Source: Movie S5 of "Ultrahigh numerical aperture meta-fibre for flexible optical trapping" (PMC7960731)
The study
The authors 3D-print a very thin, strongly focusing lens on the end of a single-mode optical fibre, and test whether the light focused by this one fibre can hold small objects in water. The objects are 2 µm silica beads and Escherichia coli bacteria.

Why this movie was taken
It is a test with a live-science object, an E. coli bacterium, in which the fibre is moved against the background. Side view through a home-built transmitted-light microscope (50× objective, 455 nm illumination); greyscale, one panel, no fluorescent marker. The low-NA illumination puts a halo around objects. The laser is 660 nm, designed to focus about 50 to 55 µm in front of the lens, up to 37 mW. The fibre is said to be at the left in Movies S1 and S2; it is presumably also at the left here, but this is not stated. Strain, lens sample, playback speed and scale are not given for this movie; no clock or scale bar is visible in the frames supplied.

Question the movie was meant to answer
When the fibre is moved, how does the bacterium's position behave relative to the fibre and to the background?

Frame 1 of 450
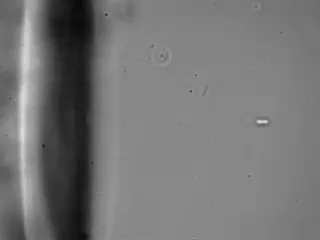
The system is a single E. coli cell in water in front of a fibre whose printed lens focuses 660 nm light. E. coli is a rod, typically about 1 µm wide and 2–4 µm long. Its protein-rich cytoplasm has a slightly higher refractive index than water, so a tight focus can draw the cell toward the brightest light, while scattering pushes it along the beam. Opposing this are Brownian motion and, if the strain is motile, thrust from rotating flagella, which are too thin to see here. Moving the fibre will test whether the cell follows the focus or stays with the surrounding water.

At the start, one compact rod lies well in front of the blurred fibre end, with its long axis pointing toward the fibre. In other single-beam traps, rods usually align with the beam because this puts most of their volume in intense light, so this cell is probably already held. Its distance from the fibre, roughly 13 body lengths, fits the designed focus if the cell is about 4 µm long. A fainter, tilted rod nearer the fibre may be a second bacterium at another depth. One frame cannot separate trapping from chance alignment, nor show whether the cell is alive or swimming.

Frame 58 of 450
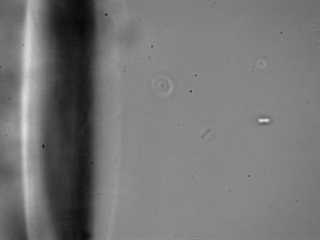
The bright E. coli cell is almost certainly being held: it keeps its place in front of the fibre and its alignment while its surroundings drift past. The second, tilted rod and two out-of-focus particles all move the same way, across the fibre face. The particle about as far from the fibre as the bright cell travels some four to five cell lengths, whereas that cell shifts only a fraction of its length. The unmoving dark specks are probably dirt in the optics, so they are no reference for the water.

The fibre barely moves in view, so this looks like water flowing past it. Objects farther from the fibre go farther, as expected if drag at its face slows nearby water, though depth may also contribute. The free rod also turns, probably from shear and Brownian rotation, while the bright cell only wobbles slightly, suggesting its orientation is restrained too. Optical forces probably balance the drag, but adhesion to glass remains possible until the fibre clearly moves.

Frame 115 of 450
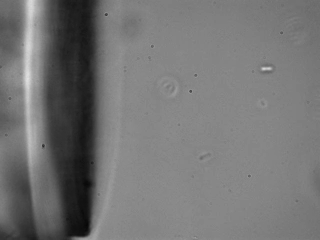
The focused light now carries the E. coli cell with the fibre. As the lens slides sideways, the cell travels about four of its own lengths, matching a dark mark on the lens at the start, fast middle and slow end of the move. This rules out the cell being stuck to stationary glass. Swimming is also a poor explanation, because flagella drive E. coli along its long axis and this cell moves broadside, still pointing at the fibre.

The untrapped objects behave differently. The large ringed particle closest to the fibre briefly reverses and follows it, the tilted rod almost stops, and the small particle out near the focus only slows; all then resume their drift. The moving fibre face probably drags nearby water along, so entrainment weakens with distance and cannot explain the cell's full displacement. Mid-move, the cell tilts slightly as it passes the small particle, which continues uncaptured, probably at another depth.

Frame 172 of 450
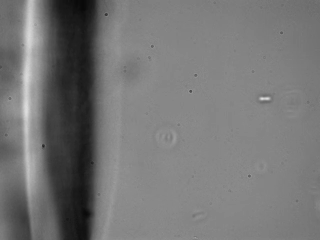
The trap carries the E. coli cell back the other way, so the coupling to the fibre works in both directions. The fibre first pauses, then moves sideways at a nearly steady pace before slowing, reversing its previous travel. The cell matches each phase and covers about two and a half of its own lengths, as does the dark mark on the lens, while still pointing at the fibre.

This time the fibre moves with the drifting water, so passive drift needs checking. It does not fit: the cell stays put during the pause while free objects keep moving, and the small particle at a similar distance ends up travelling about twice as far. Water is therefore still slipping past the cell, though more slowly while the fibre moves, which probably eases the drag on the trap.

The blurred particle beside the lens and the large ringed one speed up during the move, whereas those near the focus hardly change pace, supporting the idea that the fibre drags nearby water.

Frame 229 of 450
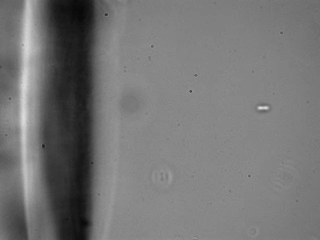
The E. coli cell stops when the fibre stops, and it also follows a small shift along the beam. At first the fibre finishes its sideways move and the cell goes with it, both covering a little under one cell length. Around the end of that move the fibre backs away by roughly 0.15 of a cell length, and the cell shifts toward it by a similar amount and stays there. This does not yet show an axial pull, because the free particles, both beside the lens and near focal distance, step the same way by about as much. Water drawn after the fibre could therefore have carried the cell.

For the rest of the interval the cell stays put and aligned, while free particles at similar distances travel five to six cell lengths. The free rod turns before leaving the view, so the held cell's steady orientation is again probably optical. The particle beside the lens slows once the fibre stops, again suggesting entrainment.

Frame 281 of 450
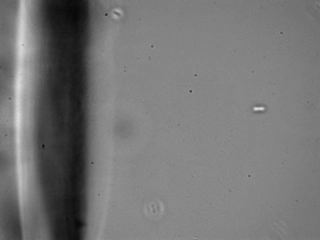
The E. coli cell first holds station against the flow, then begins a larger move along the beam as the fibre backs away. For most of the interval the fibre is still and the cell keeps its place and alignment, while a blurred particle beside the lens drifts about two cell lengths and a fringed one near focal distance about four and a half. Midway the cell's image dims by about a fifth for some twenty frames and then recovers, without leaving its place, so it probably makes a small depth excursion or tips slightly within the trap.

From about frame 276 the fibre retreats by almost half a cell length, and the cell shifts toward it by about a third. The gap is now about a tenth of a cell length wider than at rest, which may mean the cell lags, since single-beam traps are usually softer along the beam.

The move alone does not prove an optical pull. The three free particles near the lens jump toward the fibre, probably with water following its face, and the faint particle near focal distance moves about as far as the cell.

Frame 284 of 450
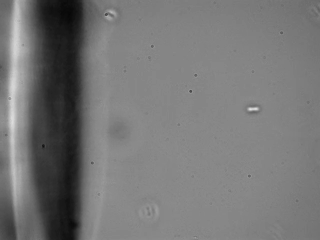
The E. coli cell keeps pace as the fibre retreats steadily by about another half cell length along the beam. The cell moves toward it by nearly the same amount and stays aligned, so the gap, still about a tenth of a cell length wider than when the fibre was at rest, scarcely changes. Any lag is therefore not growing, as expected if the cell has settled into a balance between trapping force, drag and scattering.

This stretch does not prove an axial pull, though. The free particles near the lens move toward the fibre about as far as the cell, and so, by a little less, does the faint one near focal distance. Water drawn after the fibre could carry them all, or the microscope view may be shifting, leaving only the dirt specks fixed.

Across the beam the evidence is clearer: the free particles keep drifting sideways while the cell hardly does, so it is still held laterally.

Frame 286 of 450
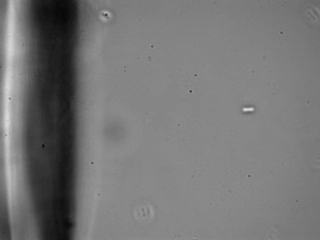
The E. coli cell continues toward the retreating fibre without falling further behind. Both move about 0.4 of a cell length along the beam, in two roughly equal steps, and the gap stays about a tenth of a cell length wider than when the fibre was at rest. The cell still points at the fibre, with at most a slight tilt, which probably reflects Brownian rocking within the trap.

The axial pull remains unproven. The free particles near the lens shift about as far as the cell, and the faint one beyond focal distance also moves toward the fibre, by roughly two-thirds as much. A fibre face that fills much of the view should drag water over a distance comparable to its own width, so widespread motion that weakens outward fits entrained water without needing the whole chamber to shift. How much extra force the trap supplies along the beam cannot be read from so short an interval. Sideways, the free particles drift a little farther than the cell, which agrees with continued lateral holding.

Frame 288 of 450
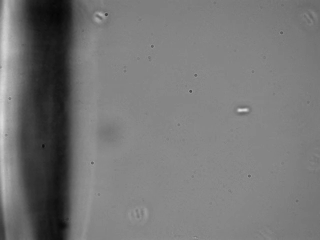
The E. coli cell goes on following the retreating fibre, moving about 0.4 of a cell length along the beam. The lens edge moves a similar distance or slightly more, so the gap is nearly unchanged. The cell seems to advance less in the first step and more in the second, which could be a brief lag and recovery in a soft axial trap. Brownian jitter could produce the same small difference.

The two distinct free particles near the lens also move toward it by almost the same amount as the cell, so axial pull still cannot be separated from shared motion of the water or chamber.

Sideways, the cell barely shifts, whereas the free particle beyond it drifts about a third of a cell length and those nearer the lens drift less. The lateral optical force is therefore probably still resisting this flow. The cell's slight tilt has nearly gone, consistent with small Brownian rocking in an aligning trap.

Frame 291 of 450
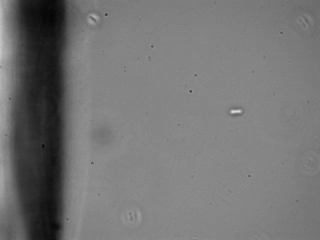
The E. coli cell stays locked to the retreating fibre, moving about half its own length along the beam in three nearly equal steps. The lens edge covers the same distance, so the gap does not change within the interval. It remains about a tenth of a cell length wider than it was while the fibre rested, and it has stayed near that value through most of the retreat. A lag that persists without growing while the speed is steady is what a soft axial trap balancing viscous drag should show.

Free particles near the lens also move back by almost the same amount. The blurred, rod-like particle beyond the cell moves only about two-thirds as far. The cell therefore matches the fibre better than this more distant object does, which favours an axial optical pull added to the motion of entrained water. Its different depth and distance mean it does not report the flow exactly at the cell.

Sideways, the cell and a dark mark on the lens both shift by roughly a tenth of a cell length, while the distant particle drifts about a third. The cell thus follows the fibre rather than the flow, still pointing at the lens.

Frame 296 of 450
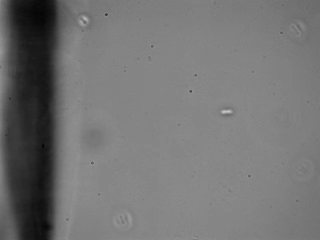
The E. coli cell stays at its working distance as the fibre retreats by roughly 0.7 of a cell length, and it moves slightly farther than the lens. The retreat slows by about a third at the end, and as it slows the widened gap begins to close, as an axially soft trap should do when drag falls. The cell's image also starts to dim, probably from a small depth change or tipping.

Much of this axial motion is shared. The free particles near the lens retreat as far as the cell, but the distant ones move only about 70–80% as far. The cell keeps up with the fibre where free objects at or beyond its distance do not, which supports an optical pull added to entrained water, although their depths differ.

Across the beam, the cell barely shifts, whereas the distant particles drift over half a cell length and those near the lens only a third or less. This fits flow slowed by the fibre face and shows that the cell is still held sideways, probably by the focused light.

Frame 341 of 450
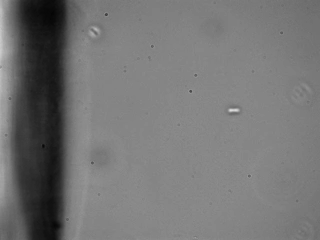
The E. coli cell stays in its optical trap as the fibre's retreat ends at about frame 300, through a pause of some thirty frames, and as the fibre starts to advance. During the pause the cell barely shifts, while free particles at similar or greater distances keep drifting across the beam. Over the whole interval they travel about five cell lengths, against about one for the particle nearest the lens, which fits water slowed by the fibre face. The cell dims by about a third early in the pause and recovers by about frame 321, probably a passing depth excursion or tilt that the trap survives.

The stop bears on the axial question better than the retreat did. As the fibre slows to a halt, the widened gap closes back to its resting value, so the cell settles inward relative to the lens. Scattering pushes outward and cannot do that, so a backward gradient force is probably acting. During the pause the cell does not creep away, although a slight drift of free particles toward the lens may help hold it.

Late in the interval the fibre advances and the cell moves away ahead of it by nearly one length, still aligned. The gap is now about a tenth of a cell length narrower than at rest: the lag has reversed sign with the direction of travel, as a soft axial trap predicts. The distant free particles move forward about four-fifths as far, so entrained water also contributes.

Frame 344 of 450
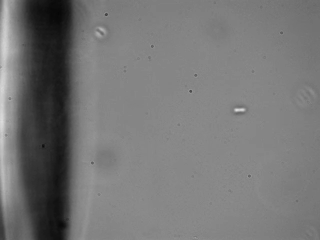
The E. coli cell is carried outward as the fibre advances, so the coupling works in both directions along the beam. The lens edge and the cell each move forward by about half a cell length. The gap is steady through the interval but stays about a tenth of a cell length narrower than when the fibre was still, the small constant lag expected of a soft axial trap under drag. The cell seems to take larger steps at first and a smaller one at the end, which may be Brownian jitter around that lag.

The particles near the lens advance about as far, as expected if the fibre pushes water ahead of it. The fringed particle beyond the cell moves only about three-quarters as far. A similar shortfall appeared during the retreat, which supports optical coupling on top of entrained water, although its greater distance or different depth could also explain it.

Sideways, that particle drifts about 0.3 of a cell length while the cell scarcely moves. The cell still points at the lens with a slight tilt, so lateral and orientational holding probably persist.

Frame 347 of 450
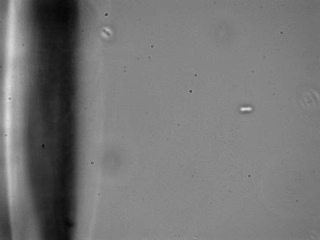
The E. coli cell continues outward with the advancing fibre, so the trap shows no sign of losing it. The cell and the lens edge each advance about half a cell length, and the gap keeps the slightly narrowed value it has had since the advance began. The cell's first step is somewhat larger than the next two, while the ringed particle beside the lens moves more evenly. That difference is small enough to be Brownian jitter in a soft axial trap.

The free particles near the lens advance about as far as the cell, and the faint one above it nearly so. Water pushed by the fibre therefore probably accounts for most of this axial travel. The fringed particle beyond the cell is partly leaving the view, so it is a poor check on the earlier shortfall.

Sideways, free particles drift on by about 0.1 to 0.3 of a cell length, while the cell shifts slightly the opposite way. The dark mark on the lens shifts the same way by the same amount, so the cell is following a small sideways movement of the fibre against the drift. Passive flow would not do that, so the light is probably still restraining the cell laterally and keeping it pointed at the lens.

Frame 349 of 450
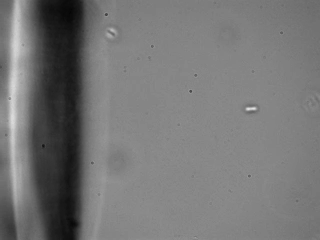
The trap continues to carry the E. coli cell outward without loss. The cell and the lens edge each advance about 0.4 of a cell length in two nearly equal steps. The uneven stepping of the previous interval does not recur, so it was probably Brownian jitter. The gap itself stays about a tenth of a cell length narrower than at rest, so the steady lag of a soft axial trap persists while the fibre moves fast.

The ringed particle beside the lens advances as far as the cell and the other blurred ones nearly so, so entrained water still probably explains most of the axial travel. The fringed particle beyond the cell seems to advance less, but it is cut off by the edge of the view.

Sideways, that particle drifts roughly a quarter to a third of a cell length, while the cell barely shifts. The cell tilts slightly but still points at the lens, consistent with small Brownian rocking against an optical aligning torque. The ringed particle, possibly another bacterium, stays oblique, so the shared motion alone does not align objects with the beam.

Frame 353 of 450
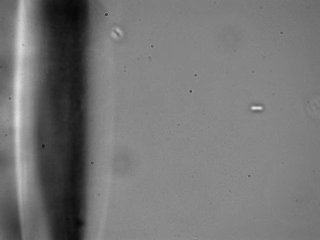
The E. coli cell slows with the fibre instead of coasting on. The lens and cell each advance close to half a cell length, but nearly half of that comes in the first step; the remaining steps are much smaller. Bacteria in water have negligible inertia, so the cell should slow almost at once. The cell covers slightly more than the lens, so part of the narrowed gap reopens. That is what a soft trap should do when drag falls, as scattering and gradient pull regain their resting balance.

The ringed particle slows in the same way and covers about the same distance, while the faint one above the cell covers only about two-thirds of it, so entrained water contributes but weakens away from the lens.

Sideways, that faint particle drifts about 0.3 of a cell length, while the cell and the lens mark both shift slightly against the drift, the cell following the fibre. The cell's tilt disappears, but the ringed particle turns to a steeper oblique angle. Free rotation for one and alignment for the other again suggest that light restrains the trapped rod.

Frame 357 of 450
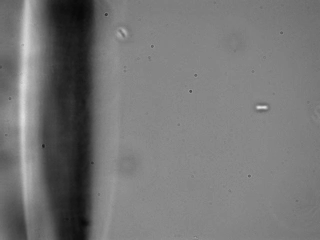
The trap goes on carrying the E. coli cell outward, now at about half the earlier pace. The slowing in the previous interval was therefore not the end of the move. The cell advances about 0.4 of its length in small, fairly even steps, and the lens edge covers the same distance within error. At this lower speed the gap is still narrower than at rest, but by less than during the fast advance. A lag that shrinks with speed is what viscous drag against a soft axial trap predicts.

The blurred particles near the lens advance about as far as the cell, as expected of water carried by the fibre face. The faint particle above the cell advances only about 70% as far, which leaves room for optical coupling to make up the difference for the cell.

Sideways, that faint particle drifts about a third of a cell length while the cell, like the lens, shifts slightly the opposite way, still pointing at the lens, so lateral and orientational restraint probably persist. The ringed particle remains oblique and steepens further.

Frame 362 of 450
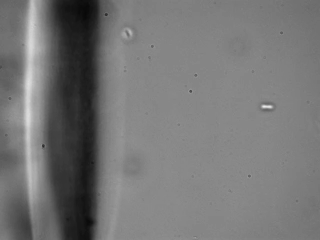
The trap keeps the E. coli cell close to its working distance through more slow, steady advance. The cell and the lens edge each move outward about 0.4 of a cell length in small, nearly even steps, and the slight narrowing of the gap seen at this pace neither grows nor disappears.

The axial comparison again depends on distance from the fibre. The two blurred particles near the lens advance as far as the cell, while the faint one above it covers only about two-thirds of that distance. Water pushed by the fibre therefore probably explains most of the travel, but without some optical force the cell should gradually have fallen behind.

Sideways, the faint particle drifts about a third of a cell length, while the cell shifts very slightly against the drift, together with the lens, so lateral holding persists. The ringed particle turns to a steeper angle, whereas the cell stays pointed at the lens, which again fits free rotation outside the light and optical alignment within it.

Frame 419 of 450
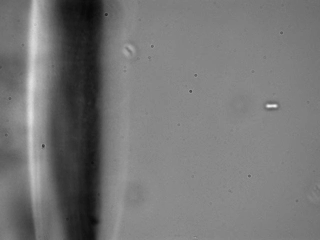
The fibre's slow advance ends early in this interval, at about frame 368, and the trap then holds the E. coli cell still against the flow. The cell moves outward about a third of its length, slightly farther than the lens, so the gap narrowed during the advance relaxes back to its resting value. It then stays at its working distance and pointed at the fibre. Its lack of outward creep during this second pause again suggests that a backward gradient force balances scattering.

The pause also tests the sideways hold. The faint particle drifts nearly five cell lengths, reaching the cell's level across the beam but nearer the lens, and the fringed one beyond the cell drifts at least as far. The cell barely shifts. The faint particle crosses uncaptured, probably at another depth.

The two particles beside the lens travel only about one and two cell lengths, again fitting water slowed by the fibre face. The ringed one first turns steeper still and then back to a shallower angle, which favours Brownian turning over steady shear; the trapped cell keeps its alignment.

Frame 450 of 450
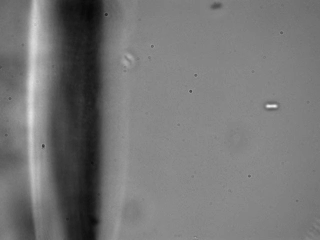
The fibre rests to the end of the movie, and the trap keeps the E. coli cell at the same working distance, pointing at the lens with only slight rocking. Water keeps flowing: near focal distance, the faint particle and the fringed one drift at least two and a half cell lengths, while those beside the lens cover roughly 0.8 and 1.2. The drift is steady, so the optical force probably balances an almost constant drag.

Late on, a dark rod about as long as the held cell drifts in at the same pace, tilted to the beam. It is probably another bacterium at a different depth, showing how a cell outside the focus behaves.

Overall, the cell's position is set by the fibre, not the background. Sideways trapping is well supported. Axial trapping is also supported: water carried free objects near focal distance only about three-quarters as far as the fibre moved, whereas the cell kept up, lagging by about a tenth of its length in whichever direction it was pulled and settling back each time the fibre stopped. The laser was never visibly switched off, so the trap was not tested by release, and nothing here shows whether the cell is alive.

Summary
The system is probably an optical trap. Light focused from the fibre draws one E. coli cell toward its brightest region, apparently strongly enough to resist drag and Brownian motion. The rod points at the lens throughout, as E. coli also does in a single stationary infrared beam (PMC6911073), probably because this puts most of its volume in intense light. No clock is visible, so times are frame numbers.

At frames 1–58, the cell held station while free objects drifted across the fibre face. By 115 it had followed the fibre sideways for about four cell lengths, and by about 193 it had been carried back a little over three. Between about 276 and 300 the fibre retreated and the cell followed for a little over three lengths. From about 331 to 368 it moved outward about four lengths with the advancing fibre, then stayed put to frame 450 while water flowed past. Free particles shared much of the axial motion, nearly all of it beside the lens but only about three-quarters near focal distance, which fits water dragged by the fibre face. Twice the cell dimmed and recovered (about 243–262 and 293–320), probably small depth excursions or tilts within the trap.

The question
The bacterium keeps its position relative to the fibre and moves against the background. Sideways, the answer is clear: frame 115 shows it carried with the fibre, 172 shows it carried back, and 58, 229, 419 and 450 show it holding while free particles drift.

Along the beam, the working distance stays within about one per cent although the cell moves several lengths. The small changes are informative. The gap widens by about a tenth of a cell length during the retreat (281–291), narrows by a similar amount during the fast advance (341–349), by less when the advance slows (353–362), and returns to its resting value at each stop. Water alone, judging by free particles near focal distance, would have left the cell a growing distance behind. A lag set by speed rather than distance travelled points to a soft axial trap working against drag. The free particles lie at other depths, so releasing the cell by switching off the laser would still be the missing control.

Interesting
1. The held cell looks dumbbell-shaped, with brighter ends and a faint waist, in practically every frame, and the waist does not deepen. A cell in the companion recording of E. coli trapped for a minute shows the same pattern just as steadily. It could be starting to divide, but diffraction or defocus is more likely; confidence in division is low. A membrane dye or labelled FtsZ, followed until separation, would test this.

2. The held cell shows no recognisable swimming or escape attempt, and the late dark rod (450) drifts at the flow's pace. The cells could be non-motile, inactive or damaged, or the trap could mask thrust. I am fairly sure no swimming is visible, but not why. In other trapped E. coli, running flagella make the body roll at about 10 Hz (PMC10739816), so fast position tracking, release of the cell and a viability dye would separate these.

3. Objects beside the lens drift more slowly than those near the focus, and the ringed one, probably a rod-shaped bacterium, turns back and forth. Slow water there could give cells longer to meet and colonise the surface. The slowing is likely real, though depth may contribute; colonisation is a guess. Depth-resolved tracer beads and adhesion counts with the laser off would test it.

